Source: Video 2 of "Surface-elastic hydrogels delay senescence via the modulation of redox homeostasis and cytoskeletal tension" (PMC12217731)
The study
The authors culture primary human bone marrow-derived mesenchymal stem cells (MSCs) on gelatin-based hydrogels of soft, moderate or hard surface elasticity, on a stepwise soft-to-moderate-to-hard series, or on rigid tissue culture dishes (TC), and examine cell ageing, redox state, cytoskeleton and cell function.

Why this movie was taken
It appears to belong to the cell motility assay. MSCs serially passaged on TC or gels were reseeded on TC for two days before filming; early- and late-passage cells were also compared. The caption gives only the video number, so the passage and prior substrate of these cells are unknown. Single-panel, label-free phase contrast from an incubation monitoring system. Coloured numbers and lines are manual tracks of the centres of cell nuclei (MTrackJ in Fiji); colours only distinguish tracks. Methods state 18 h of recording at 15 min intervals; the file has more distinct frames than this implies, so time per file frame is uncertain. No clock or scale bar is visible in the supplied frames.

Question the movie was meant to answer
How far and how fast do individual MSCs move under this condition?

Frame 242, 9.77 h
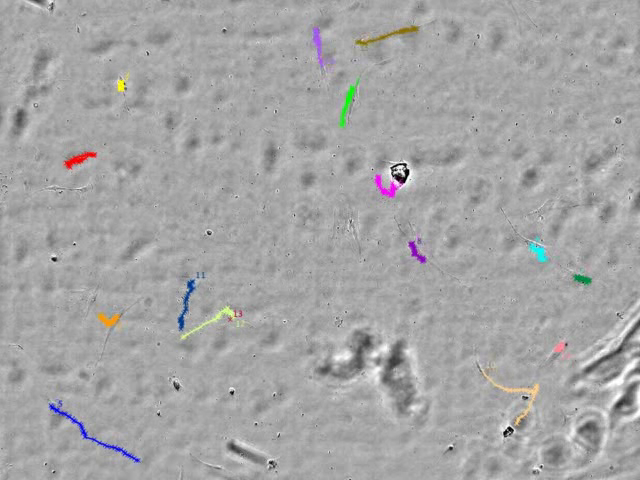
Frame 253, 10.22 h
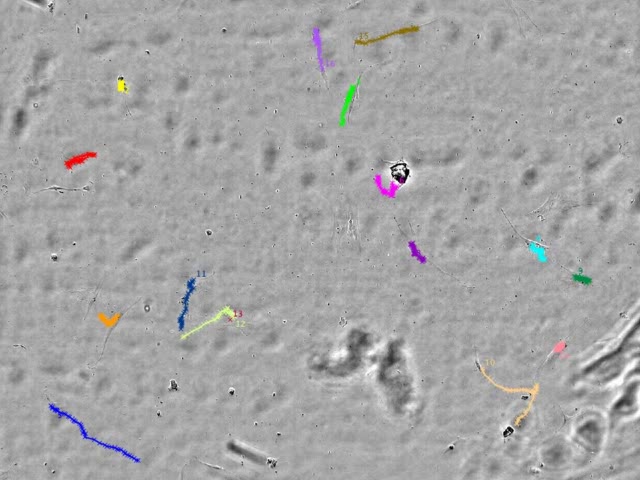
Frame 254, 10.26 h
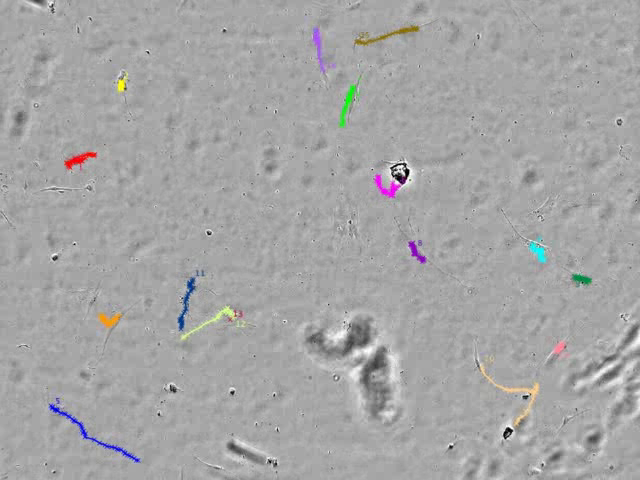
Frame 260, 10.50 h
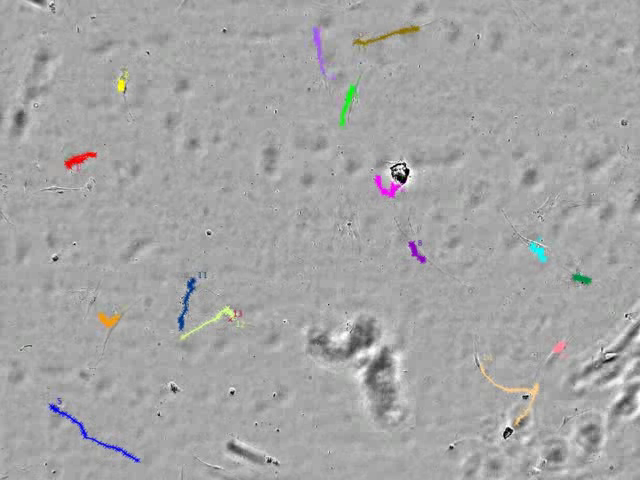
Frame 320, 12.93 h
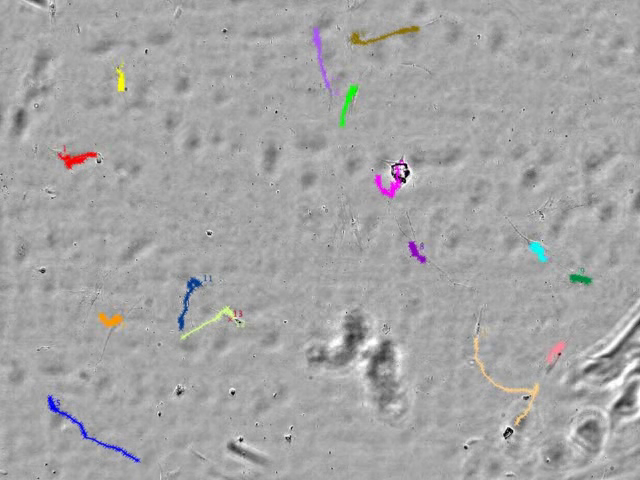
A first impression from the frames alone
An untracked granular body crosses the dish at nearly steady speed for about 10 h. Frames: a compact, speckled body is visible beside the clump's upper arm from about 8.2 h. It can be followed, with a poor view near 10.3-11.3 h where it lies against the clump, and ends well to its right at 18 h. The path is almost straight and covers very roughly one-fifth of the field width, similar to the longest tracked paths. It appears sharp while the clump is blurred, so it probably lies near the dish plane. The clump sways without net drift over the same period, so simple bulk flow does not obviously explain the motion. Inference: it could be a small motile cell or cell fragment, debris rolled by slow near-surface convection, or debris pulled by an MSC margin too thin to see. The notes and tracks do not cover it.

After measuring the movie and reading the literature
Loose debris drifting together across the dish
A small speckled body that seemed to cross the dish on its own is most likely loose debris, because about 20 other compact untracked objects in the same movie all moved the same way, though mostly more slowly, while the tracked cells went in many directions.

What is missing comes first. A cell-free dish and viability or DNA staining cannot be run on a movie. The reader's strict test, other particles at the same velocity, is met for direction but not for speed: the body moves right faster than 26 of 28 other tracks over shared hours.

The body itself is real. One picture per acquisition shows a granular cluster about 10 px wide, present from frame 1, passing the process of cell 11, cell 12 and the blurred clump. It covers 284 px along a 290 px path, and one-fifth of the field in the reader's window, as stated. Its speed is not steady: about 14 px/h, then 20-23, then 10-11.

It is not alone. A linker that recovered most of this path without an anchor found 28 other straight untracked tracks, 27 heading right. After merging two likely duplicate pairs and setting aside six cell-like or unclear tracks by eye, 20 of 20 compact objects head right. Shuffled acquisitions gave almost no such tracks, and reversed time reversed the direction. One granular cluster resembles the body closely and moves 15.2 px/h against 17.7. Twelve manual cell tracks point in many directions, and the picture shifts by only 1-2 px.

The best reading, about 80%, is debris drifting or rolling near the dish floor. Shared direction is seen; the drift being passive is inferred, and its cause (flow, tilt, vessel motion) is untested. Unequal speeds fit particles of different size and height, as with beads in PMC7644619, but the body's higher speed also leaves room for a motile cell, about 13%. A body-centred average shows a compact core like debris and unlike the broad signal of cells 5, 11 and 15. The test is weak, however: thin cells 10 and 16 barely register, and the body's surround is above its own control, with the clump nearby.

Among the other movies a clear shared direction appears in only one of four: Video 4, eight of eight downward. Videos 1 and 5 are mixed and Video 3 has too few; none of these objects was checked by eye.

The source passages, Figs 5 and 6, Fig. S18 and the supplement text describe cell migration only. The practical point is a caution for this video: automatic tracking would pick up untracked debris along with cells. It is an ordinary imaging nuisance and scores low.

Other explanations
1. Small motile cell or very flat MSC of which only granules show (about 13%). For: directness 0.98, granules rearrange, faster than 26 of 28 other tracks. Against: same direction as 20 of 20 compact objects; signal is a compact core. Calibrated lamella test, centre / 5-10 / 10-15 px: body 7.8/2.8/2.3; cells 5, 11, 15 are broad (5.9/4.4/2.9, 6.8/5.1/3.4, 4.1/3.8/2.8); debris like the body (11.8/2.6/1.7, 7.6/2.4/2.2). But thin cells 10 and 16 give only 2.3/2.5/2.3 and 3.0/2.5/2.1, and the body's outer rings (2.3-2.5) exceed its own control (1.4-1.5), with clump signal nearby. So a cell as faint as 10 or 16 is not excluded.
2. Debris carried by a hidden MSC margin (about 3%). No margin seen; same limit of the test.
3. Anucleate cell fragment crawling (about 2%). Nothing for it specifically.
4. Different particles in succession (about 1%). Not supported by continuous tracking; the clump crossing is the weak stretch.
5. Frame or registration drift (under 1%). 1-2 px against 284.

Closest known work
Nearest opened: PMC7644619 (opened at keywords): microbeads and Jurkat cells in fluid carried by laser-driven thermal convection and thermophoresis, speed depending on bead size and height. Same: passive transport with unequal speeds. Differs: laser heating, thin device, no MSC motility assay.
PMC6233481 (opened at keywords): cell-tracking annotations include dead-cell debris. Differs: no directed drift in passages returned.
PMC10752880 (opened at keywords): floating cells can distort wound assays. Differs: no shared drift of debris in passages returned.
PMC12198726 (not opened, abstract): particle near a wall in shear, theory.
Left as new: only that debris in this video shares a direction, an ordinary imaging nuisance.

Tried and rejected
First path finder jumped onto the clump after f300; redone with finer high-pass and end anchor, cross-checked without anchor. Rayleigh p about 3e-11 is dropped as evidence because tracks include duplicates and neighbours are not independent. The lamella test was calibrated and is inconclusive for thin cells. One common velocity is rejected. An apparent bend in the cell 11 process at f24-36 is a single event and not pursued. No scale bar, so no micrometre speeds.

